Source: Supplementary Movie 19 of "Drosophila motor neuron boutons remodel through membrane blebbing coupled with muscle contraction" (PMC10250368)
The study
The authors use dissected third-instar Drosophila larvae to study how motor neurons form new boutons at the neuromuscular junction after high-potassium stimulation, and test whether muscle activity plays a part.

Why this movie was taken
It is a check of a method in which larval fillets are stretched with extra dissection pins. Body-wall muscles carry Tropomyosin-GFP (a muscle protein tag, shown in grey). The view is of ventral muscles in abdominal segments A2-A4. Three panels, left to right: "Unstim relaxed" (normal HL3.1 saline, larva pinned at about 70% of its original length), "Stim relaxed" (high-potassium saline, same pinning), "Stim stretched" (high-potassium saline, larva returned to its original length with 4 extra pins between A2 and A4). In the protocol, one larva goes through the three conditions in succession. Spinning disk microscopy, one frame every 500 ms; the printed clock runs from 00:00 to 01:00 (min:s). No scale bar is visible in the frames seen.

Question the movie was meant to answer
How much, and in what pattern, do the body-wall muscles move in each of the three conditions?

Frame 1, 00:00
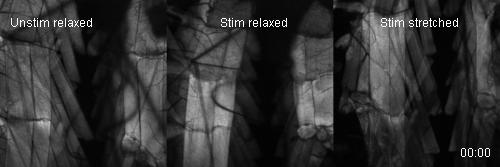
The body wall of this larva is a repeating set of muscles, each a single multinucleate cell. Broad ventral longitudinal fibres run head to tail, meeting end to end at segment borders, with slimmer oblique fibres beside them. Tropomyosin-GFP marks the thin filaments, so it reports where the contractile apparatus lies, not calcium or firing; the dark strands crossing the fibres are unlabelled, probably tracheae or nerves.

Normally, motor neurons release glutamate at the neuromuscular junctions, the muscle depolarises, calcium enters, and troponin-tropomyosin shifts to let myosin pull. High potassium depolarises neurons and muscle directly. The test is whether this drives contraction and whether holding the body wall at its original length restrains it.

The fibres already differ between conditions. Between clear borders, a longitudinal fibre in the stimulated relaxed larva spans roughly two-thirds of its unstimulated counterpart and looks brighter, as expected if shortening packs more tropomyosin into less area. In the stretched larva the fibres look longest, consistent with the extra pins pulling the segments out. Segment identity and magnification may not match exactly, and focus could affect brightness, so one still frame suggests contraction but cannot yet show movement.

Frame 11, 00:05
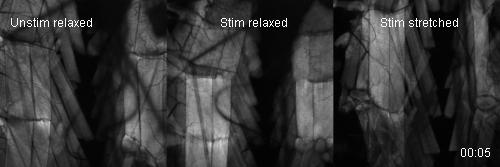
In the relaxed larva in high potassium, the longitudinal fibres are cycling rather than locked in contracture. On the side named here the first side, the bright ventral segment lengthens slowly for three seconds or so and faster near the end, as its far border moves away and the leaning column straightens. Its broad lateral fibre gains roughly a fifth, its slimmer medial fibre about two-fifths. Across the midline, two segments in series also lengthen together by nearly a fifth, but only until about 00:04; the medial fibre of the segment beyond the bright one then begins to shorten again, so the two sides are not in step.

Muscle cannot push itself longer, so cross-bridges in the lengthening fibres are probably letting go as calcium is pumped back into the sarcoplasmic reticulum, while elastic body wall or contracting neighbours pull them out. The frames can't separate these. The fibres are now much closer to unstimulated length, so the earlier two-thirds ratio captured a contracted phase, not a fixed state.

The unstimulated fibres hold still, as expected without added depolarising drive. The stretched fibres barely change length, with only slight reshaping at their ends: their drive may persist while tension keeps them nearly isometric.

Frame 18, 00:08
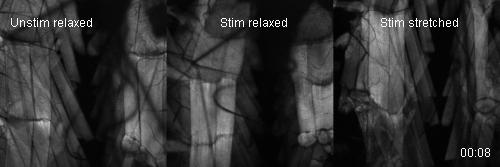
High potassium is now driving fibres in series and side by side against each other. Across the midline in the relaxed larva, the two in-series segments shorten together by over a tenth, mostly early, but not evenly: in the bright segment only the broad lateral fibre shortens, by about a quarter, while in the next segment only the medial fibre does, by about a fifth. Their partners hold nearly constant length. The shared border is therefore pulled in opposite directions and bows into a step. Each column probably has one contracting winner that takes up the slack while the fibre in series with it resists.

On the first side, the bright segment changes little in overall length while its two fibres diverge, the lateral one extending and the medial one shortening slightly, so their far border develops a step. In the last half second the opposite border is pulled abruptly toward the bright segment and the adjoining segment's own far border comes into view, so that neighbour has probably begun to contract and the whole column is being displaced.

A locomotor wave in an intact larva would normally recruit both sides together, so local depolarisation and calcium cycling is a likely explanation, though unequal tension through shared attachments also contributes.

The stretched fibres keep their length, with a small abrupt shift near 00:07 that is clearest in the oblique fibres; the unstimulated fibres remain still.

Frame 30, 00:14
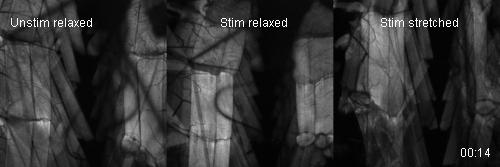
On the first side of the relaxed larva, the adjoining segment is now the one contracting: by about 00:10 it is shorter by nearly a fifth than before its bout began, and the bright segment is towed along the body axis and stretched by about a tenth. As this contraction eases, between 00:10 and 00:12, bright Tropomyosin-GFP patches appear in the stretched segment, one partway along its broader fibre and a second near its far end. Local calcium release probably shortens some sarcomeres while others in series yield, although a bulge entering focus would also look bright. By about 00:13 the column has been carried back, the bright segment is close to its earlier length and bright throughout, and the step between its fibres has largely levelled, so brightness alone does not report shortening.

Across the midline, the pair that had contracted lengthens by about a fifth, mostly by 00:11. Early on, the medial fibre of the bright segment, which had resisted while its in-series partner shortened, carries a similar bright patch until about 00:10. In the last second the pair shortens again, this time through the opposite two fibres: medial in the bright segment, lateral in the next. A patch in a resisting fibre on both sides links it to uneven activation along one cell, and the two sides still keep different times.

The stretched fibres keep their length, with slight tugging at a lateral attachment; the unstimulated fibres stay still.

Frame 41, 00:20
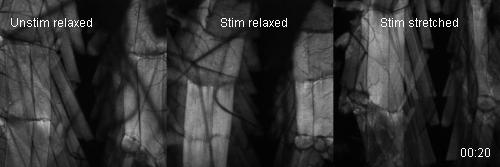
High potassium now drives the strongest shortening yet on the first side of the relaxed larva. Its bright segment shortens by only about a twentieth until 00:18, then by roughly a further sixth in two seconds. The fibres widen as they shorten, as expected of cells of nearly constant volume, so this is probably active contraction as calcium rises and cross-bridges engage. Both borders travel the same way in the last second, showing that the segment is also being displaced, either by neighbouring fibres or by slack body wall. Brightness barely rises and the borders blur, so some apparent shortening may come from tilting out of the focal plane. The previous bout here shortened the adjoining segment, so the two segments have taken turns.

Across the midline, a full contraction comes first and is over before the first side's begins. By about 00:17 the medial fibre of the bright segment and the lateral fibre of the next have each shortened by a quarter to a third from their lengths at 00:13, while their in-series partners hold. This is the mirror image of the pattern at 00:08. From about 00:17 both release, the step at their border levels by 00:20, and the pair lengthens by over a tenth. The sides are out of step, but each fibre pair seems to alternate which member wins, as if a fibre that has just contracted were less excitable next time.

The stretched fibres keep their length, with only slight tugging at attachments; unstimulated fibres remain still.

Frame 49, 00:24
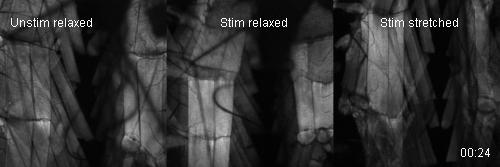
Two processes now separate in the relaxed larva: fibres being carried by their neighbours, and fibres changing length themselves. On the first side, the bright segment is displaced along the body axis until about 00:21 with almost no length change, probably towed through its shared attachments. Its far border becomes stepped as the two side-by-side fibres diverge. From about 00:22 the segment travels back, the step levels, and the fibres lengthen by nearly a tenth, mostly in the last second, so cross-bridges are probably releasing after the contraction seen at 00:20.

Across the midline, the opposite happens: from about 00:22 the in-series pair shortens by about 15%. The pattern seen at 00:08 returns, with the lateral fibre of the bright segment and the medial fibre of the next each losing a quarter to nearly a third, while their partners barely change. Tilt or focus may exaggerate this. This third bout follows the previous ones by about eight to nine seconds, so the side has a rhythm as well as an alternation of winners. Contraction here during release on the first side again argues against one bilateral wave.

The stretched muscles make a small abrupt shift near 00:22, displacing their ends by a few percent of fibre length without clear shortening; the unstimulated fibres remain still.

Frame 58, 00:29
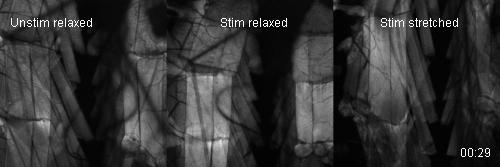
In the relaxed larva, high potassium has reached a shared release phase: fibres on both sides of the midline give way. On the first side, the bright segment lengthens by about a tenth in two steps: one border moves away within the first half-second, the fibres hold until about 00:27, then the opposite border yields by 00:28. Across the midline, the pair that had shortened by 00:24 extends slowly at first, then abruptly at the same moment, gaining about a quarter. The step at its border levels as the medial fibre of the next segment also lengthens.

Calcium reuptake and cross-bridge release probably make these fibres compliant, while body-wall recoil or unseen contracting neighbours extend them. The near-simultaneous second step suggests mechanical coupling or common relaxation, so local cycling alone does not explain all the motion; one coincidence does not establish coordination.

The stretched larva makes its largest movement so far: near 00:25, within half a second, the central column is jerked along the body axis. Its V-shaped end travels by about 6-7% of fibre length and the other end less, so the central fibre is drawn out by a few percent, and the new position persists. Nearby parts move by different amounts, so this is not a simple shift of the whole field; neighbours in series may have contracted, though yielding at a pin could also do it. The unstimulated fibres remain still.

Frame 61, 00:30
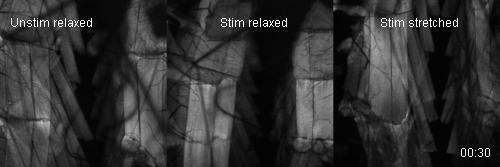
High potassium now re-engages fibres on only one side of the relaxed larva, so the shared release phase was brief. In about a second and a half the first side's adjoining segment shortens clearly, as its far border draws closer, and the border it shares with the bright segment is pushed toward the latter. Calcium is probably rising again there and cross-bridges re-forming. The last bout on this side shortened the bright segment, so the two segments again take turns. The bright segment's broad lateral fibre also shortens, by nearly a tenth, while its medial fibre changes little.

The two side-by-side fibres therefore shear past each other: steps form in the same direction at both ends, so unequal pull from in-series partners probably displaces one fibre relative to the other. The bright segment dims slightly, again showing that brightness is a poor length gauge.

Across the midline, the fibres keep their length and drift only slightly, which weakens the case for sustained bilateral coupling. Stretched fibres hold length and their newly displaced position, and unstimulated fibres stay still.

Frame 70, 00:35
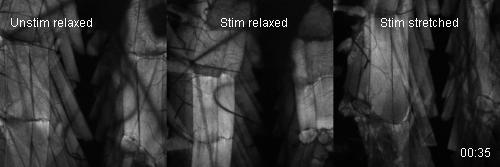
In high potassium the two sides of the relaxed larva swap roles again. Across the midline, two segments in series contract together, mostly between 00:31 and 00:33: their outer borders draw toward each other, shortening the pair by roughly 15%, then largely hold. That inward movement from both ends argues for active shortening rather than towing. The shared border develops a step because the medial fibre shortens by about a third in the bright segment, while the lateral one shortens nearly as much in its neighbour. This is the arrangement seen at 00:17 and the mirror of that at 00:24, so the two diagonal pairs of fibres are alternating, one bout each, about every eight to nine seconds. In-series partners thus seem to compete, with the loser of one bout winning the next, perhaps because it is rested or its calcium store refilled.

On the first side, both fibres of the bright segment barely change overall length until about 00:33, while separate Tropomyosin-GFP patches brighten within them and the adjoining segment stays short. As that neighbour lets go and the patches spread out or fade, the bright segment lengthens by about a tenth. This resembles 00:11-00:12 and fits local sarcomere shortening offset by yielding elsewhere; recurrence at the same phase makes a chance drift in focus less likely, though bulging into focus remains possible.

Stretched fibres keep their length; unstimulated fibres stay still.

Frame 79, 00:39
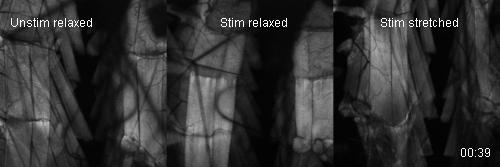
In high potassium the two sides of the relaxed larva begin to coincide. Across the midline, the pair of in-series segments that had shortened lengthens again by about a fifth, mostly between 00:36 and 00:38. The medial fibre of the bright segment, which had shortened most, extends most, so the border step levels. This fits calcium reuptake and cross-bridge release, with elastic recoil restoring length. In the last half second the pair just begins to shorten again.

On the first side, the bright segment holds its length until about 00:38, apart from a faint Tropomyosin-GFP patch appearing near its far end. Within the last second or less, both borders draw inward and the fibres widen by about a tenth. Both fibres shorten by roughly 15%, the medial one perhaps slightly more. Inward movement plus widening supports active contraction rather than towing; the patch may mark where sarcomeres engaged first, but focus could explain it. Release was slow on one side and contraction abrupt on the other, yet both sides now enter contraction within about half a second of each other.

Stretched fibres tug slightly at their V-shaped end without clear shortening; unstimulated fibres stay still.

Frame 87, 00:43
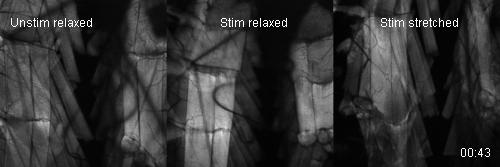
High potassium now drives both sides of the relaxed larva to shorten together, so their opposite phases were not a fixed rule. On the first side, the bright segment shortens by a further 10-15% by 00:41, is carried back while regaining some length, then returns close to its starting length in the last half second as its border step levels. The late lengthening fits cross-bridge release, with the carrying probably due to in-series neighbours.

Across the midline, contraction is stronger and outlasts it. Both outer borders of the in-series pair draw inward by 00:42, which argues for active shortening. The bright segment's lateral fibre and the next segment's medial fibre each lose more than a quarter of their length, while the other two change little. A large step forms where they meet. The diagonal pair that won at 00:24 has thus won again, after the opposite pair's turn at 00:33.

In the stretched larva a second tug comes near 00:42: lateral attachments shift back abruptly, and the fibre across the midline moves and brightens, perhaps from contraction or entering focus. It is smaller than the jerk at 00:25 and begins to reverse it. The broad central fibre barely changes length, so stretch appears to restrain motion without abolishing it. Unstimulated fibres stay still.

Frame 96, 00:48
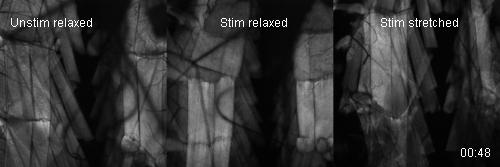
High potassium's bilateral contraction now gives way to release on both sides of the relaxed larva, though each side yields on its own time course. Across the midline, the in-series pair lengthens by roughly a fifth, mostly in one abrupt step between 00:44 and 00:45, then holds. The lateral fibre of the bright segment, which had shortened most, extends most, levelling the border step. That fits calcium reuptake and cross-bridge release, with elastic recoil or unseen neighbours restoring length.

On the first side, the bright segment lengthens by nearly a tenth by 00:45 and holds. In the last second it is carried along the body axis without changing length, its broad lateral fibre moving further than the medial one, so steps form at both ends. The adjoining segment shortens, by up to a fifth, as its far border comes into view, so it is probably contracting while the whole column is towed, though tilt could contribute. It is this neighbour's turn, after the bright segment's bout at 00:41.

In the stretched larva, the V-shaped end drifts back steadily over the whole interval, by about 6% of fibre length, while the other end returns by less. The few percent by which the central fibre had been drawn out is lost again, by elastic recoil or slow active shortening. Unstimulated fibres stay still.

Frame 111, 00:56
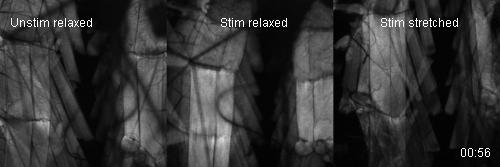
High potassium drives both sides of the relaxed larva through a shared contraction and release. By 00:51, the in-series pair across the midline has shortened by about 15% as its outer borders draw together, supporting active contraction. The medial fibre of the bright segment loses nearly a third and the lateral fibre of the next about a fifth, so the diagonal pair seen at 00:33 has its turn and the border steps that way again. On the first side it is the adjoining segment that stays contracted; the bright segment is towed along the axis by about a tenth of its length without shortening, and local Tropomyosin-GFP patches appear in both its fibres, as at 00:11 and 00:33, again while its neighbour is short.

The shortening holds for a second or so, then both sides yield between 00:52 and 00:53, regaining their starting length or nearly so. This second near-simultaneous release strengthens the case for mechanical coupling or common drive alongside local calcium cycling. From then to 00:56 both segments of the first side's column are carried back along the axis with little length change, suggesting that unseen in-series fibres are pulling.

Stretched fibres keep their length with only small end shifts; unstimulated fibres stay still.

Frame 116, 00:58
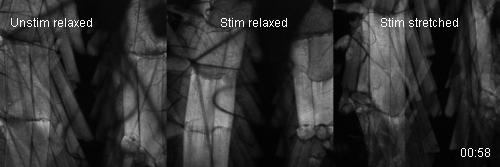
High potassium drives another bilateral contraction in the relaxed larva, the third in which both sides shorten together, so shared drive or coupling is a recurring feature. On the first side it is again the bright segment's turn. It loses about 15% of its length by 00:57, mostly as its far border draws in, as though the near end were better anchored. Shortening then slows, reaching about a fifth by 00:58, while the near border bows inward and pulls on the adjoining fibres. Those neighbours have probably become more compliant and resist less. The bowing fibre ends pull away from a dark strand that stays put, so it overlies the border rather than marking it. The medial fibre's far end moves in further, forming a step.

Across the midline, the in-series pair shortens more steadily, by about a fifth, its outer borders converging. The medial fibre of the next segment loses over a third and the lateral fibre of the bright segment over a quarter, the same diagonal as at 00:24 and 00:42. Strict turn-taking between the two diagonals is hard to explain by one nerve command to each whole segment; it fits fibres that compete in series and recover between bouts.

Stretched fibres keep their length and unstimulated fibres stay still, so restraint persists even during this strong bout.

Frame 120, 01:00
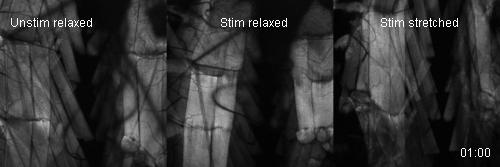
High potassium's last contraction is now unwinding on the first side of the relaxed larva, first as a redistribution of pull rather than a simple release. From about 00:59 the bowed near border springs back toward the fixed dark strand, and the neighbours it had stretched shorten again, by recoil or renewed contraction. The broad lateral fibre travels with it at nearly constant length, so it is probably still engaged and being towed. The medial fibre lengthens by somewhat under a tenth, levelling the far step, as if its cross-bridges let go first.

Across the midline, the in-series pair stays short, while V-shaped folds appear in the lateral fibre of the next segment, the one that is not shortened, perhaps from slack or uneven contraction.

The stretched fibres and their attachments are now nearly quiet, shifting by no more than about 1-2% of fibre length and lying close to where they began. The unstimulated fibres stay still. Stretch therefore limits shortening; its earlier jerks show some pull remained, but because this condition came last in the protocol, rundown may contribute to its weak movement.

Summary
Larval body-wall muscles are single multinucleate cells joined end to end across segments, so each fibre's length reflects its own cross-bridges and the pull of its neighbours. Without stimulation they held essentially still for the full minute. In the relaxed larva, high potassium produced rhythmic shortening and release rather than steady contracture, with single fibres changing by 10-40% over a few seconds or less. Across the midline, seven contractions came about 8.5 s apart, each shortening the in-series pair by 13-20%. Each used one of two diagonal sets: medial fibre of one segment with lateral fibre of the next (00:08, 00:24, 00:42, 00:58), or the mirror image (00:17, 00:33, 00:50). On the first side, bouts alternated between the adjoining segment (00:10, 00:30, 00:49) and the bright one (00:20, 00:40, 00:57), at intervals that fell from about 11 to 8.5 s. The sides were out of step early and nearly in step from 00:39. Inward-moving borders and widening fibres indicate active contraction; at other times segments were towed at constant length (00:21, 00:48). In the stretched larva the central column jerked along the axis at 00:25, was drawn out by a few percent and drifted back between 00:42 and 00:48. Calcium cycling probably underlies the bouts, but Tropomyosin-GFP does not report it.

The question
The movie answers clearly for these fields, and only partly for the method in general. Unstimulated fibres show no visible length change (00:00 to 01:00 superimpose, apart from brief twitches at one border, at the limit of resolution). Stimulated relaxed fibres move most, in regular bouts of contraction, release and towing that alternate between fibres and segments; compare 00:08, 00:17, 00:24 and 00:33. Stimulated stretched fibres vary by a few percent in length, with sudden shifts at 00:22, 00:25 and 00:42 and no matching rhythm. Stretch thus coincides with restrained shortening without abolishing pull. With one larva shown, stretched last, rundown could contribute; tilt and focus affect some lengths, no scale bar is visible, and force is not measured.

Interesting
First, constant high potassium gives a rhythm. Its 8.5 s period lies in the range of forward waves in isolated larval nervous systems, 8.1 ± 2.8 s, which also show left-right asymmetric activity (PMC4637366). Patterned motor input is therefore possible if the nervous system was left in place, which is not stated; calcium cycling in muscle is the other candidate. I am confident of the rhythm, not of its source. Muscle GCaMP imaging with nerves cut or glutamate receptors blocked would separate these.

Second, the alternating winners suggest that fibres in series compete and that the one that just shortened is weaker next time. One command per segment would not easily make side-by-side fibres alternate. Bright patches recur in bright-segment fibres while their in-series neighbours are short (00:11, 00:33, 00:50), so they are less likely to be random focus changes, though bulging could still mimic them. I am confident of the alternation, less of its cause. Calcium imaging with sarcomere-length measurements and z-stacks would test this.

Third, the two sides came into step late. Mechanical coupling, common drive, or two similar rhythms drifting into phase could each explain it, and one minute is too short to tell. Longer recordings, with the midline cut, would help. Force recording with the order of conditions reversed would show whether stretch restrains active muscle or drive had weakened.

